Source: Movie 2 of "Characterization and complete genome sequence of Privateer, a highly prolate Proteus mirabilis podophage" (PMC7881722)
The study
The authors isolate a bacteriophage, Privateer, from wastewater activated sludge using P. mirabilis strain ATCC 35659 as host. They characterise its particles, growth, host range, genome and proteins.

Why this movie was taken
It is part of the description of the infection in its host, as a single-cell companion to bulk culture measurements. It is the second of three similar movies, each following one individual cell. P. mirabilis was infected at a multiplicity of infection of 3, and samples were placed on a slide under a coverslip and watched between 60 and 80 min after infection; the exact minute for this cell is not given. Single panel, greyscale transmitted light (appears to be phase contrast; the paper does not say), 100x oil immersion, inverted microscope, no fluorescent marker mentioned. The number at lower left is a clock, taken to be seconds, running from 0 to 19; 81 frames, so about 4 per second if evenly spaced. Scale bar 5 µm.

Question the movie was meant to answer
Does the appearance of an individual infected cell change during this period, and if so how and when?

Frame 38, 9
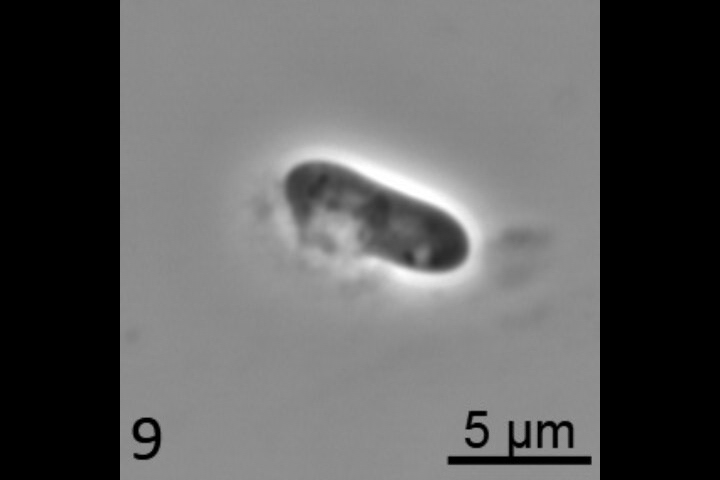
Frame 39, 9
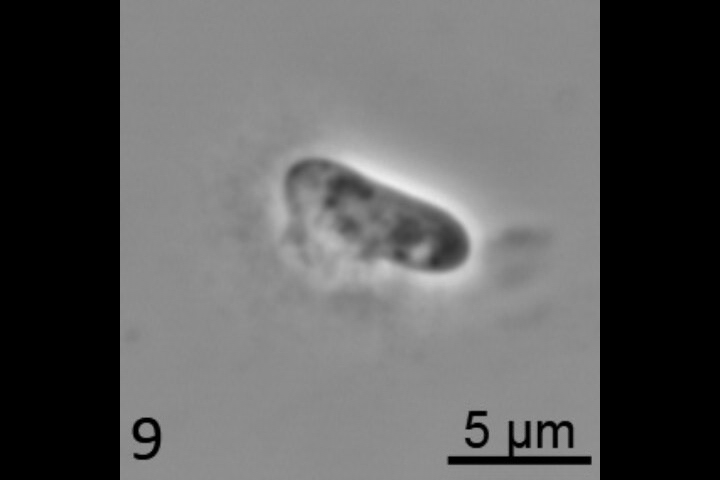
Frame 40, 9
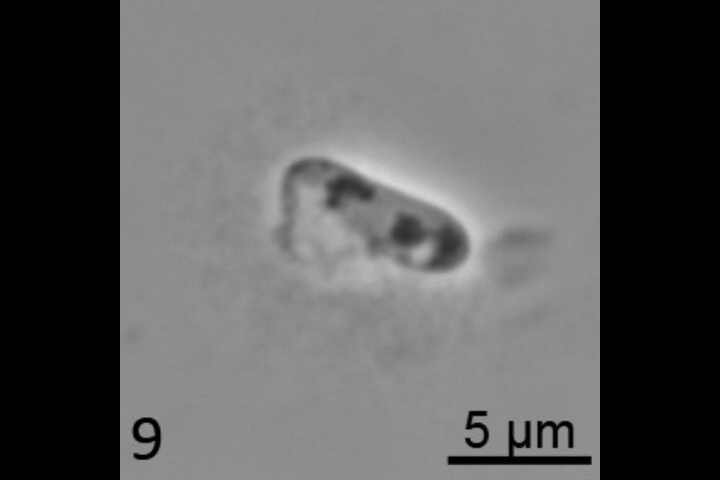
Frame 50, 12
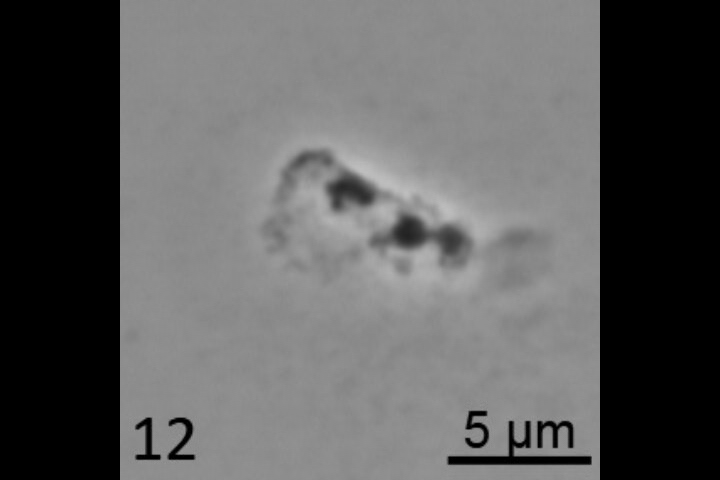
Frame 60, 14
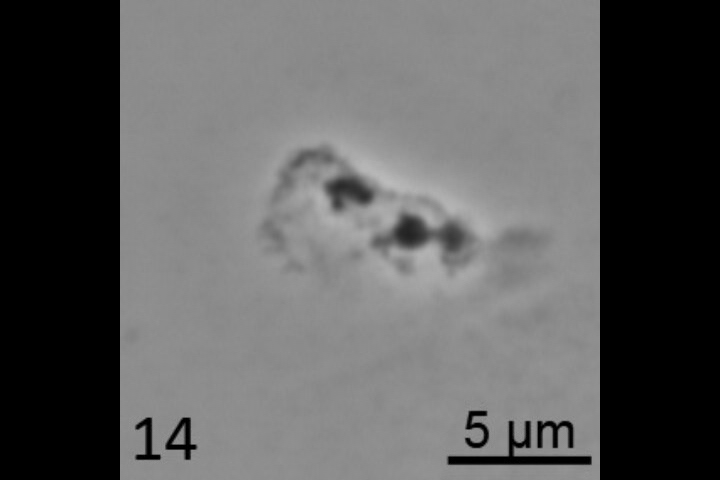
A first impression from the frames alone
A round body becomes compact and very dark as the cytoplasm leaves, instead of unravelling. Seen: the round pale zone of the intact cell sits where a vague grey patch appears at frame 39. That patch is a distinct dark body by frame 40, and rounder and darker by frame 42, then keeps its size for about 10 s. It ends darker than the pale zone looked inside the intact cell, although that zone also had cytoplasm above and below it. Known: bacterial nucleoids are held compact partly by crowding and generally expand when cells are opened. Inference: a plain nucleoid should have swollen or frayed here. The material may therefore be condensed or cross-linked: DNA packed with protein, a cluster of phage heads or procapsids, or a protein aggregate. It may even condense on meeting the medium. Much of the darkening could still be phase-contrast shade-off and halo loss, so optics must be excluded first. This goes beyond the notes, which treated the body as unchanged and only better revealed.

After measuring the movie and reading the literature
Pale body in infected bacterium survives cell bursting
In one phage-infected Proteus cell, and clearly in one of two others, a zone that looked pale before bursting was a dark remnant afterwards; an optical model suggests this colour switch needs no compaction, but what the remnant is made of was not tested.

Three tests that would decide what this body is cannot be run here: a DNA stain with DNase, quantitative phase, and lysis of uninfected cells. What follows concerns position, size and optics.

In the intact cell the far half carries a round zone paler than the cytoplasm. When the wall tears at frame 38, a dark ball appears at that spot and stays to the end of the movie. Its centre shifts less than 4 px. Its darkest grey falls from 65 at frame 39 to 49, 44 and 40 in the next three frames, then creeps to 35, on a steady background of 140. The first reader was right about position, darkening and persistence, but not about compaction: the half-maximum diameter goes from 0.88 µm (pale) to 1.07 and then 1.14 µm (dark).

The rule is not general. In this cell 1 of 3 pale features inverts; a small dot stays bright and the brightest zone does not become a dark body. The ball overlaps the pale mask more than random placement does, but not significantly (65% vs 33%, p = 0.14). Of the other two cells, s003 repeats (85% vs 51%, p = 0.014) and s005 does not (40% vs 44%, p = 0.55).

How can a body darken while material above and below it leaves? In a phase-contrast model, an unchanged body less dense than cytoplasm is pale before and darker after in 62 of 90 settings with full source sampling, and equal or denser bodies never are. Fitted at constant mass, the data prefer 8 to 18% swelling; no change fits less well, shrinkage worse still. The model treats the cell as thin, and its pre-lysis grey depends on how the light source is sampled, so it shows only that condensation is unnecessary.

The body therefore swells little, if at all, over 10 s. Its modelled dry mass, 80 to 220 fg or at least about 40 fg, exceeds a chromosome (4.4 fg) or the DNA of 140 phages (14 fg). I infer DNA held with protein, RNA or ribosomes. A solid ball of heads is unlikely, since the reported burst would fill about 2% of it, but packages like those of SU10 could lie within it.

The passages read in the paper mention only abrupt explosion after little change. Pale, low-density nucleoids are known, RNA stabilises isolated ones, and SPP1 forms a ribosome-free DNA compartment. What is left as new is one clear view, with one repeat in two, of such a zone outlasting phage lysis: a new case of a known kind.

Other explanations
1. Real condensation on meeting medium, about 10%. For: it darkens, and in the model constant-mass contraction from 1.25 to 1.1 µm also darkens. Against: apparent width rises, and shrinkage fits worse. Not excluded without quantitative phase.
2. A solid mass of phage heads or procapsids, about 7%. For: related phage SU10 makes honeycomb head packages. Against: 140 heads of 145 x 35 nm occupy about 0.013 µm³, about 2% of a 0.7 µm³ ball (inference), and denser bodies were never both pale before and dark after. Packages scattered in a DNA region, or many non-infectious heads, are not excluded.
3. Protein aggregate or trapped cytoplasm, about 11%. For: mass exceeds DNA; s005 and the near half of this cell show dark masses unrelated to pale zones. Against: this ball sits on a pale zone.
4. Drift, focus or display artefact, about 2%: background and neighbouring debris are steady; model defocus of 0.3 µm does not remove the inversion.

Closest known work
Nearest: PMC11205073 (opened), review: nucleoids look pale in phase contrast because less dense than cytoplasm (index about 1.35 vs 1.37). Same: pale body. Left as new: watching one such zone become a lasting dark remnant during phage lysis.
PMC13212656 (opened): SPP1 makes a ribosome-excluding DNA compartment without shell. Differs: B. subtilis, cryo-tomography, no remnant in passages read.
PMC4281155 (opened): SU10, a C3 phage, honeycomb head packages in fixed sections.
PMC10865782 (opened): lambda lysis leaves less refractile rod ghosts; retained bodies not described in passages read.
PMC6907758 (opened): RNA stabilises condensed isolated nucleoids, so retention need not imply phage.
PMC7589130 (search abstract only): phiKZ shelled pseudo-nucleus.

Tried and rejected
First simulation had the wrong phase sign and was discarded. Two-radius source sampling proved inexact for grey levels when a single-radius run gave 150 instead of 104; the grid was rerun with all source points, and the less-dense count fell from 68 to 62 of 90. The earlier statement that the stepwise grey series matched quantitatively is withdrawn; only direction and width trend are kept. Contrast reversal of a very dense body: 0 of 132. 'All pale zones become dark bodies' rejected: movie 2 whole-cell correlation only -0.04 to -0.16, movie 3 +0.18 to +0.29; 2 of 4 large dark bodies tested at chance and the ball itself p = 0.14. Searches for lysis remnants found no match.

